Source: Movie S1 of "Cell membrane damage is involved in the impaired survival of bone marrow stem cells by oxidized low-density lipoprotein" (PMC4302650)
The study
The authors culture rat bone marrow multipotent adult progenitor cells (MAPCs) with oxidized LDL, a lipoprotein found in human blood, and ask how it affects the cells and their plasma membrane. They also test the antioxidant NAC and the membrane repair protein rhMG53.

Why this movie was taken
It is the control, with PBS and no oxidized LDL; treatments lasted 24 h. Cells were rinsed in Tyrode's solution and mixed with FM1-43 (green), a dye that does not cross intact membranes and becomes fluorescent when it enters injured cells and binds cellular lipids. Single-panel live confocal imaging began immediately after mixing: 100 frames, 4.1 s apart, nearly 7 min. No clock or scale bar is shown.

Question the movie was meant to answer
Where is the dye signal in untreated cells, and does it change over time?

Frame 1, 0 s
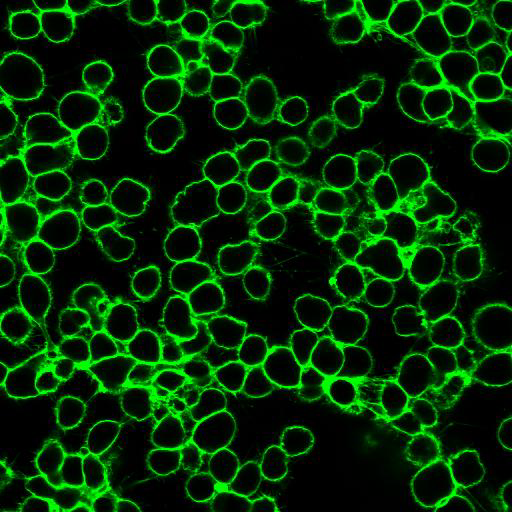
These are rat bone marrow MAPCs, multipotent progenitors, here mostly rounded and gathered in clusters, each enclosed by a plasma membrane that should keep external solutes out of the cytoplasm. FM1-43 tests that barrier. Its lipophilic tail inserts into the outer leaflet and fluoresces there, while its charged head keeps it from flipping across. If the bilayer is torn and not resealed, the dye can reach the abundant membranes inside, such as ER, mitochondria and nuclear envelope, and the interior lights up. The study asks whether oxidized LDL compromises this barrier; these PBS cells supply the baseline.

At the start the barrier looks intact in nearly all cells: FM1-43 outlines each one as a thin rim around a dark interior, so the dye has reached the surface lipid but not the internal membranes. Rim staining alone therefore does not signal injury. Fine filopodia or retraction fibres also carry dye, as expected for surface membrane. Signal is strongest where cells meet, probably because apposed and folded membranes, and perhaps membrane debris, stack up there. Small ringed profiles in some clusters could be blebs, vesicles or cell fragments. Over the next minutes, slow endocytosis could bring in scattered puncta. A breach should instead brighten the cytoplasm broadly around a darker nucleus, quickly or over minutes depending on the size of the leak.

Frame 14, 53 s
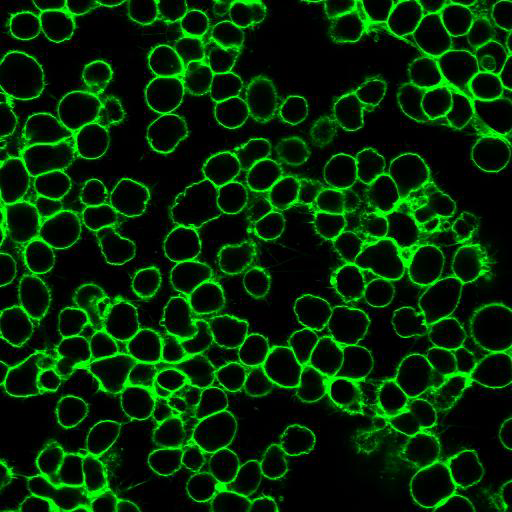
The plasma membranes still keep FM1-43 out of the cytoplasm: after nearly a minute nearly all cells keep dark interiors behind thin rims, and none shows the broad cytoplasmic brightening that an unsealed tear would predict. The rims have not brightened either, suggesting the dye in the outer leaflet was already close to equilibrium at the start.

The main change is at the free side of one cell at the outer edge of the large right-hand cluster, where a fringe of fine, dye-coated membrane appears, most clearly from about 25 s. It could be a burst of actin-driven filopodia or ruffles. It could equally be the folded, microvillus-like surface of a neighbour coming into the optical section, because the edge cell's own rim stays closed and its interior dark. Either way this is surface membrane, not dye entry. Below the same cluster, a faint haze sharpens into a lacy membrane patch, perhaps a spreading lamella or a cell surface rising into the section. A rounded cell near the upper centre turns grainier and dimmer, probably because the section now grazes its cap; that texture should not be read as internal staining.

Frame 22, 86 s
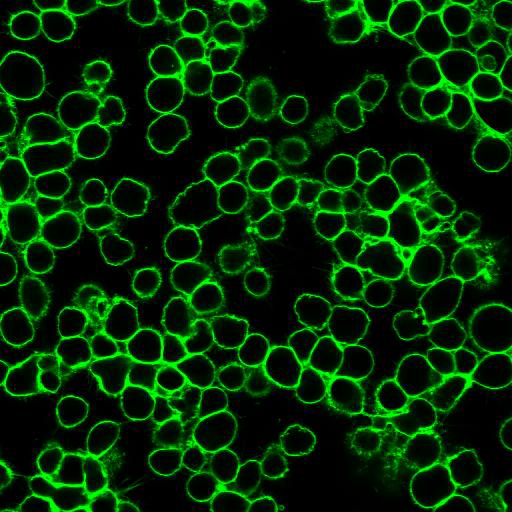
The MAPC membranes still exclude FM1-43: at 86 s no cell has filled, and most interiors stay dark behind rims only slightly dimmer than at the start. The lacy patch below the right-hand cluster has resolved into a closed rim around a dark centre, so it was probably the cap of an intact rounded cell entering the optical section, which weakens my spreading-lamella idea. A neighbouring cell with a grainy interior has likewise cleared, while the grainy cell near the upper centre has faded to a patch. Cells settling or a slight focus shift would explain these opposite changes; dye entry should not reverse like this.

Beside the edge cell, the fringe reaches farther outward and becomes more ragged, with small loops and dots rather than straight spikes. That fits growing protrusions less well and the folded surface of neighbouring cells better, though the two cannot yet be separated. In the cell with a notch at its contact site, a small dye-lined loop appears from about 70–74 s, perhaps a membrane fold or small bleb; its host stays dark, so it shows no detectable leak.

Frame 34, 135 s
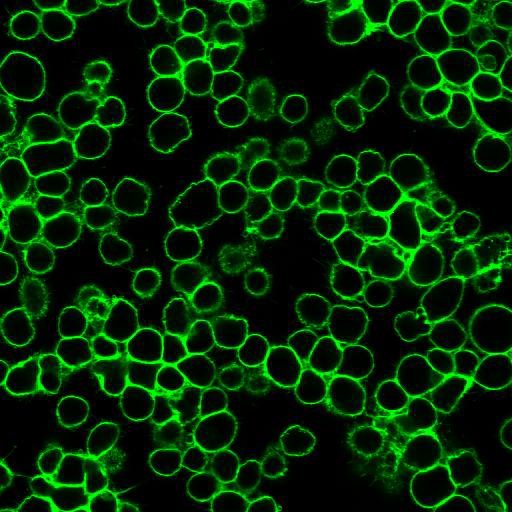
The MAPCs still hold FM1-43 mainly at their surfaces beyond two minutes: no cell has filled, and I see no clear build-up of internal puncta, so any endocytic uptake is too slight to detect here.

The main change is beside the edge cell of the right-hand cluster. The fringe widens gradually from about 111 s and by 135 s has become two lobes with partly continuous outlines, while the edge cell itself keeps a closed rim and dark interior. Two outlined lobes favour the ruffled caps of neighbouring cells entering the section over filopodia growing from the edge cell, though broad lamellae or blebs remain possible.

Elsewhere, two pairs of small profiles at cluster margins each become a single larger outline, probably because the section now passes below a fold or cleft; cell fusion is unlikely. The dye-lined loop at the notched contact persists, and its host remains dark, so this membrane fold or bleb still shows no leak.

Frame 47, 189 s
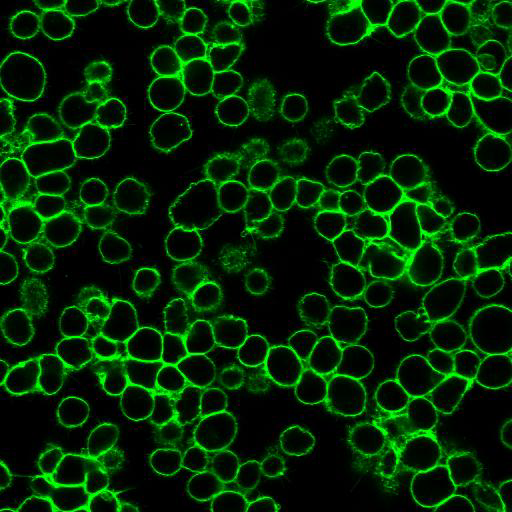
The MAPCs still keep FM1-43 out of their cytoplasm past three minutes: most interiors stay dark and no cell fills. The rims are now about a fifth dimmer than in the first minute, so surface dye is certainly not accumulating; bleaching or a more oblique cut through the membrane could explain the loss.

The two ragged lobes beside the edge cell of the right-hand cluster have become separate cells. Their lacy dye pattern clears from the middle outward between 135 and about 164 s, leaving smooth, closed rims around dark interiors. The fringe was therefore mainly the folded, microvillus-like surface of neighbouring cells entering the section, and these cells too exclude dye.

The opposite happens to the grainy cell near the centre and one at the left, whose outlines dissolve into sparse dots, probably surface folds on caps leaving the section. Cells at different heights, slowly settling or crossed by a drifting focal plane, would explain both directions; injury would not. In one upper-centre cell a single bright dot becomes distinct just inside the rim by about 160 s, possibly an endocytic vesicle or an infolding. The dye-lined loop at the notched contact persists without visible leakage into its host.

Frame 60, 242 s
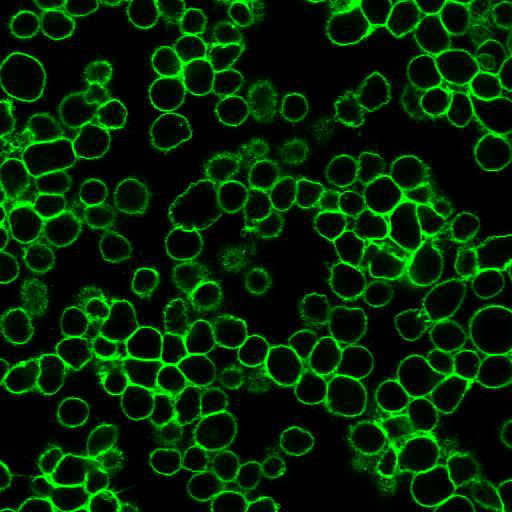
The MAPC plasma membranes still hold back FM1-43 after four minutes: no cell fills, most interiors stay dark, and rim brightness is essentially unchanged. With PBS alone, I see no sign of the sustained, cell-wide entry an unrepaired tear should give.

The clearest local change is at the notched contact. The dye-lined loop shrinks early in this interval and by 242 s is mostly short, bright spurs and dots. A membrane fold or small bleb may have flattened or retracted, or simply left the section. Its host stays dark, so the change brings no detectable leak.

The small cell near the upper left looks grainier and more evenly stained inside its rim. Taken alone, this could suggest dye entry, but the signal is dim and lacy, as on earlier caps, so its folded surface is probably grazing the section. In the lower-right cluster, a hazy patch between cells meanwhile clears toward a rim with a darker centre, the opposite change and again consistent with small shifts in height.

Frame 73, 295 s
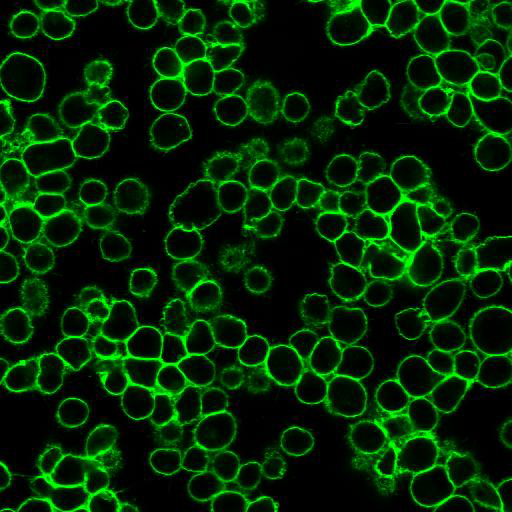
Most MAPCs' plasma membranes remain a working barrier close to five minutes after dye mixing: FM1-43 stays mainly in the rims, whose brightness has levelled off, and no cell fills. The interiors are not entirely static, however. In cells whose outlines stay sharp and the same size, the faint signal at the centre has about doubled since the first minute, though it is still only about 7% of the rim signal. The cell-free medium has not brightened, so this could be a trickle of dye into the cells or endocytosis too fine to resolve, although light from membrane above and below the section may add to it.

The grainy small cell near the upper left is a useful test. Until about 275 s it dims slightly inside while its rim sharpens, so the section probably moved away from its cap; by 295 s the interior has regained only that small loss, too little to call entry.

The scalloped cell at the upper centre-right keeps a dark interior, and one small dye-lined loop on its margin opens by about 270 s, perhaps a fold or bleb. A hazy patch in the lower-centre cluster resolves into a small ring, probably a cell being cut nearer its middle. The single dot in the upper-centre cell neither multiplies nor spreads, so it gives no evidence of a leak.

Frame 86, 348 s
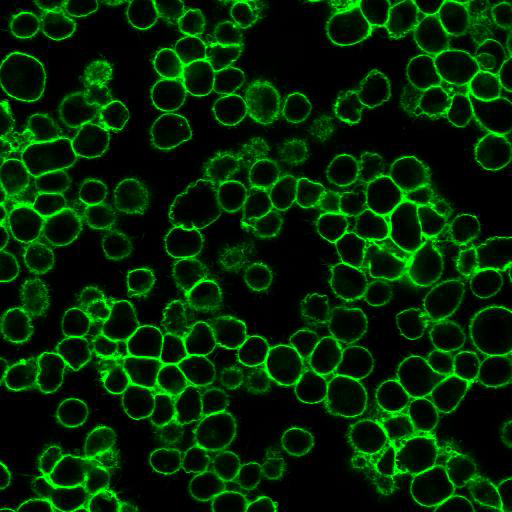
Two MAPCs now begin to look permeable, although most of their neighbours still keep FM1-43 at the surface almost six minutes after mixing. The small upper-left cell, which had shown a rim around a dimmer interior, brightens inside by about two thirds between 295 and 348 s until grainy signal spans the whole profile. The oval cell at the upper centre brightens on one side only, by about a quarter, while an oval area on its other side stays dark and its rim becomes sharper. A section drifting onto a cap should blur the rim and stain the profile evenly, so in the oval cell I favour a slow leak, with dye spreading through cytoplasmic membranes and the dark area probably the nucleus. In the upper-left cell the same is likely, but folded cap membrane could contribute.

Other cells show how height alters these profiles without such brightening. One rounded cell left of centre gains a blurred rim and a narrower outline, while hazy patches at the edge of the lower-right cluster resolve into small rings, perhaps blebs or the tips of small cells. A small isolated cell becomes more angular, which could reflect modest cortical remodelling or a different slice through it. The single dot inside the upper-centre cell persists without multiplying, so endocytic build-up as puncta remains undetectable.

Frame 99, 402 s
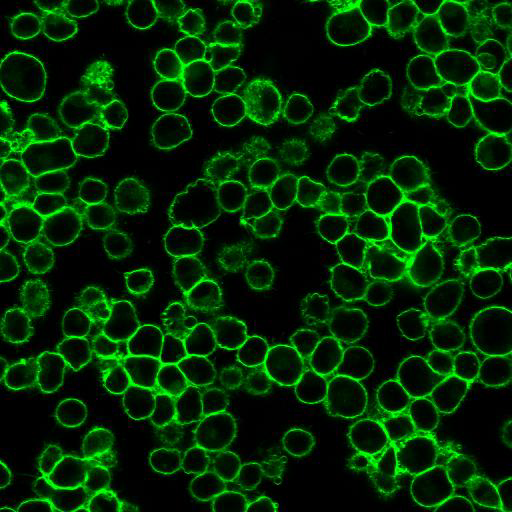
Dye entry is now the best reading for two MAPCs, while the majority still hold FM1-43 mainly in their rims near the end of the recording. The small upper-left cell keeps brightening, by more than half again since 348 s and to almost three times its level at about 270 s, and its interior is now nearly as bright as its margin. In the oval upper-centre cell the stained side brightens by a third and is full of coarse dots, while a smooth, dark, nucleus-like area beside it does not change. Leaking cells in the companion oxidized-LDL movie look the same, with bright cytoplasm around an unstained nucleus, whereas membrane caps elsewhere in this field stay much dimmer. Without a stack I cannot exclude some cap membrane, especially in the small cell.

Small dye-lined rings with dark centres appear at several margins: beside the brightening upper-left cell from about 375 s, on a small cell in the lower-centre chain at about the same time, at a contact in the upper-centre cluster, and around a formerly grainy cell in the lower-left cluster. They are probably blebs, where membrane lifts off the actin cortex, though folds or fragments entering the section would look similar. In the upper-left cell they coincide with rising internal dye, as expected if that cell is injured, but the order does not show which causes which. The upper-centre cell's internal dot remains isolated.

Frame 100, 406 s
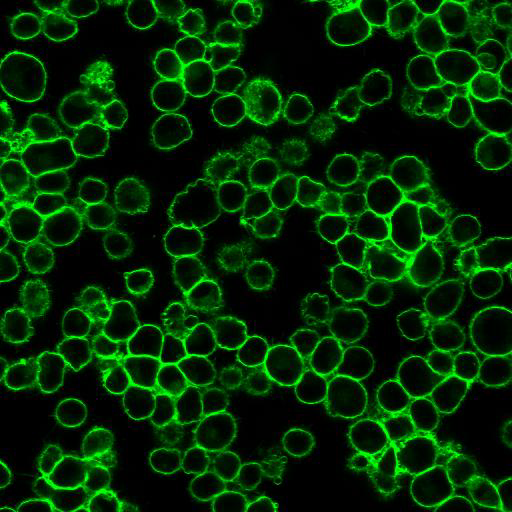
The MAPCs end the recording in two states: most still carry FM1-43 mainly in their rims, while the small upper-left cell and the oval upper-centre cell stay brightly stained inside. Over these last four seconds nothing changes abruptly. The upper-left cell brightens by only a few per cent more, and the oval cell keeps its stained cytoplasm beside a dark, nucleus-like area.

The one local difference is at the upper-left cell, where a small dye-lined ring, previously faint, becomes distinct on the side opposite the other ring. It fits a second bleb on a cell already taking up dye, but a single frame cannot separate bleb growth from a bleb shifting into the section. Its centre is darker than the cell body.

Across nearly seven minutes, then, the untreated cells' dye signal is mainly at the plasma membrane, but it is not wholly static: interiors gain a faint signal in most cells and a strong one in a couple. The barrier is largely, not perfectly, intact, and one optical plane could miss other small leaks.

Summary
Rat MAPCs depend on a continuous plasma membrane to separate the cytoplasm from the medium. FM1-43 enters the outer leaflet but cannot cross an intact bilayer, so a lasting tear should let it stain cytoplasmic membranes around a darker nucleus. At 0 s nearly all cells show dye-lined rims around dark interiors, brightest at contacts, where membranes are apposed or folded. Most keep that pattern through 406 s, although rims dim by about a fifth in the first three minutes and then level off.

Profiles change for two reasons. Between 25 and 164 s a ragged fringe beside one edge cell became the closed outlines of neighbouring cells, while other cells faded to grainy patches; cells settling or a shifting focal plane explains these opposite changes best. From about 300 s two cells probably took up dye. The small upper-left cell brightened almost threefold inside by 406 s, and the oval upper-centre cell stained on one side of a dark, nucleus-like area while its rim sharpened. Small dye-lined rings, possibly blebs, appeared at several margins from about 375 s.

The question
In these PBS cells the dye is mainly at the plasma membrane, and it does change over time, slowly and weakly. In cells whose outline stayed sharp and constant, the central signal rose almost threefold, from about 4 to 11 on the 255-step display scale, yet ended below a tenth of the rim. It rose mostly after three minutes, while the cell-free medium did not brighten. Across all followed cells the median interior rise is about 11 units, against about 38 in the companion oxidized-LDL movie, if the two share settings.

The movie answers only partly why the interiors brighten. A slow leak, fine endocytosis and light from membrane outside the section could all contribute, and in sensory neurons FM1-43 also passes through mechanosensitive channels (PMC1779769). It cannot show tears that resealed before dye was added, and alone it cannot show how oxidized LDL, NAC or rhMG53 changes the result.

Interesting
1. Two untreated cells probably became permeable late, and the upper-left one grew ring-shaped, possibly bleb-like profiles as it brightened. Confidence is moderate for entry in the oval cell, where a nucleus-like area stays dark, and lower for the small cell, where cap membrane may add signal. Handling or illumination could have injured them. Z-stacks with propidium iodide and an actin reporter, at low and high light dose, would test entry, its cause and whether blebs come first.

2. A cell in the upper-right cluster contains a dye-lined ring, faint at 0 s and clear from 53 to 406 s, while the surrounding interior stays dark. The area inside the ring is hazily stained. It could be an engulfed cell, an overlapping neighbour or a membrane invagination still open to the medium. The ring is clear, but its identity is uncertain. Z-stacks with a membrane-impermeant fluid dye would test whether it is internal and open outside.

3. The large cell left of centre keeps a scalloped, dotted outline throughout. Its folds could store spare membrane that buffers swelling. The scalloping is clear, but this role is a guess. Mild hypotonic swelling should smooth the folds before dye enters; electron microscopy could confirm them.

